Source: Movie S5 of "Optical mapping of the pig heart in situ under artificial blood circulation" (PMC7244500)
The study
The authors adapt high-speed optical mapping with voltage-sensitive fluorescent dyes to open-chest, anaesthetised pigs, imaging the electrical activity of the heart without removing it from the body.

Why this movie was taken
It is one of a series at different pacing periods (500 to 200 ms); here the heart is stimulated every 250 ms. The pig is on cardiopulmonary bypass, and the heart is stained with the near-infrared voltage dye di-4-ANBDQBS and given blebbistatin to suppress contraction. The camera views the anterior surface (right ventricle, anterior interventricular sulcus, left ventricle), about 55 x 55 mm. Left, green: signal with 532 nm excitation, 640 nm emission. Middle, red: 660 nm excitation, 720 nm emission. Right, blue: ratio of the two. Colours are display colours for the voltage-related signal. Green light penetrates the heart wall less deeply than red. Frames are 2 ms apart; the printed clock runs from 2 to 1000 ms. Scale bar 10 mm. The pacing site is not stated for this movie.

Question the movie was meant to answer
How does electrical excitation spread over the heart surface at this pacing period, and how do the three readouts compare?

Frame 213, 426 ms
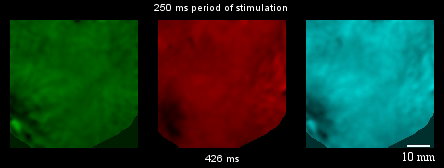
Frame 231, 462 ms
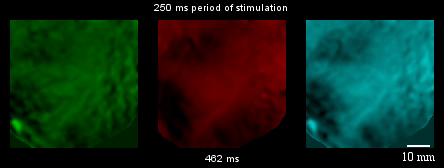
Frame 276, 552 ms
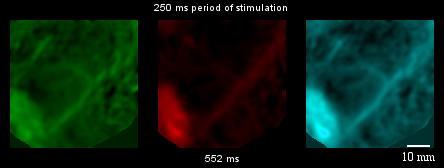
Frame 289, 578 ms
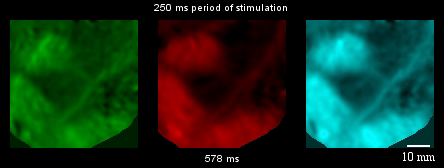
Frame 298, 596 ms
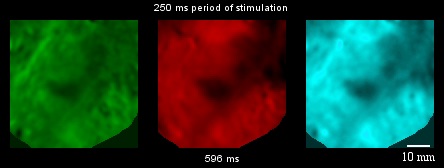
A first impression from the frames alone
Possible small, regionally selective action-potential alternans at 660 nm. Seen: half-recovery at 660 nm comes about 4-7 ms later in beats 2 and 4 in the left ventricle, and about 4-7 ms later in the central right ventricle, while the margin and outer right ventricle stay within about 3 ms of a 250 ms repeat. Established: alternating calcium release can alternate action-potential duration. Inference: a small electrical alternans may exist in the late-activated territory only, at a rate where conduction is still one-to-one. If real, it could mark the first step toward an alternating, arrhythmia-prone state in an in situ pig heart. Only two beats of each kind exist, and motion alternates in the same sense.

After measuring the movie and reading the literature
Alternating recovery times come mostly from tissue movement
In one four-beat pig-heart movie every second beat seems to recover about 4 ms later over much of the left ventricle, but the pattern follows the coronary vessels and is already present at rest, so it is probably leftover movement more than an electrical alternation, although a few milliseconds remain unexplained in some places.

Electrical alternans means that long and short action potentials take turns. The first reader saw half-recovery at 660 nm come 4-7 ms later in beats 2 and 4 in the left and central right ventricle, and suspected early alternans there.

The decisive tests are missing: the movie holds no raw image to register, no electrode trace accompanies it, and it has only two beat pairs.

The timing difference is there, but in part. A delay of 4 ms or more occurs in 29 of 53 left ventricular blocks and 11 of 31 central right ventricular blocks. The outer right ventricle is not quiet: 24 of 47 upper blocks go 4 ms or more the other way.

In the left and central right ventricle the likeliest cause is mechanical. Subtracting odd from even beats gives a picture of the sulcus vessel, its branch and the surface texture, strong before activation and reversed later in the cycle. The lower left ventricular resting level already alternates, 19, 8, 21, 10 units of about 150. A baseline shift of this kind predicts the delay with slope 1.05 and intercept 0.0 ms (95% -1.1 to 1.5) in the left ventricle. Measuring each beat from its own levels cuts the delayed blocks to 16 of 53 and 3 of 31. An injected 5 ms alternans is recovered.

At 200 ms, where alternans should grow, no left ventricular block (0 of 53) shows the delay and 11 of 53 reverse, while texture motion still repeats every second beat. The slower movies have two beats each and cannot test it.

Evidence against is substantial. Sixteen left ventricular blocks keep the delay. Pixels with a steady baseline centre near zero, but only 182 of 421 lie within 2 ms. In upper and left right ventricle, 568 of 1067 steady-baseline pixels alternate by -4 ms or less, and diastolic level does not predict this (r 0.09). At 200 ms the left right ventricle alternates in 17 of 40 blocks, 10 after correction. Clipping and texture may explain these; that is inference.

The paper says alternans appeared at 250-200 ms under green but was not apparent under red, with residual motion throughout. I viewed all six main figures; none shows this run. The supplementary trace figure that does could not be displayed. Rabbit work shows 2:1 contraction with 1:1 voltage at high rates.

Seen: a vessel-shaped alternating signal that accounts for most of the left and central delay in this one movie. Untested: what moves the tissue. I leave about 8% for a real small alternans.

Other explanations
Small electrical APD alternans in LV/central RV (about 0.10 as main cause). For: both beat pairs agree; 16 of 53 LV blocks keep +4 ms or more after correction. Against: intercept 0.0 ms in LV, vessel-shaped map, 0 of 53 LV blocks at 200 ms with 11 of 53 reversed. Green at 250 ms goes the other way, 40 of 47 LV blocks at -4 or less, though green sees a shallower layer and is motion-distorted, so this is weak.
Spatially discordant electrical alternans, LV/central RV positive and upper RV negative (about 0.05). For: upper RV -4 ms or less in 24 of 47 blocks, 19 after correction, and the ratio panel agrees (32 of 47). Against: sign boundary follows vessels; gone in red at 200 ms (34 of 47 within 2 ms); 15 of 47 blocks clipped.
RV alternans near the early-activated margin, 200 ms only. For: margin and outer RV values in a check. Against: corrected values fall to 108.1/104.8/107.9, texture motion is strong there, 12 of 40 blocks clipped. Undecided.
Activation alternation or pacing jitter (about 0.03). About 1 ms at 250 ms, too small; at 200 ms central RV activation alternates about 2 ms.
Noise or drift alone (about 0.02): null contrasts speak against it.
Alternating calcium may drive the motion without resolvable voltage alternans: compatible, untested.

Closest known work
Nearest: PMC7244500 (opened), the same recording; states green-only alternans at 250-200 ms and residual motion. Left as new: only that a small red threshold-time shift exists in this movie and mostly tracks the vessel-textured baseline.
PMC7264405 (passages opened): rabbit hearts; above 8 Hz contraction goes 2:1 with a half-frequency peak while voltage stays 1:1. Same kind of dissociation; differs in species, rate, no blebbistatin, and motion tracking.
PMC6224482 (passages opened): untracked motion broadens apparent APD and carries image texture. Same artefact class, not beat-alternating.
PMC3630331 (passages opened): dog RV, true alternans usually first on endocardium, 2 ms criterion; a lead for deep alternans.
PMC10952556, PMC13370694: seen in search only, not opened.

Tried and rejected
Fixed-level timing alone: biased by baseline. Steepest-descent time: noisy, mixed signs. Linear baseline between diastolic windows: leaves up to 4 ms in the muscle boxes and more in the sulcus. Ratio panel: LV mixed (15 of 53 up, 11 down), but it mixes green distortion, so not decisive. Last beat in late regions: cut off. Template in two-beat movies: cannot separate drift from alternation. Direct registration: impossible, uniform temporal mean. My first version said steady-baseline pixels alternate by under 1 ms; that is a median, the spread is wide.

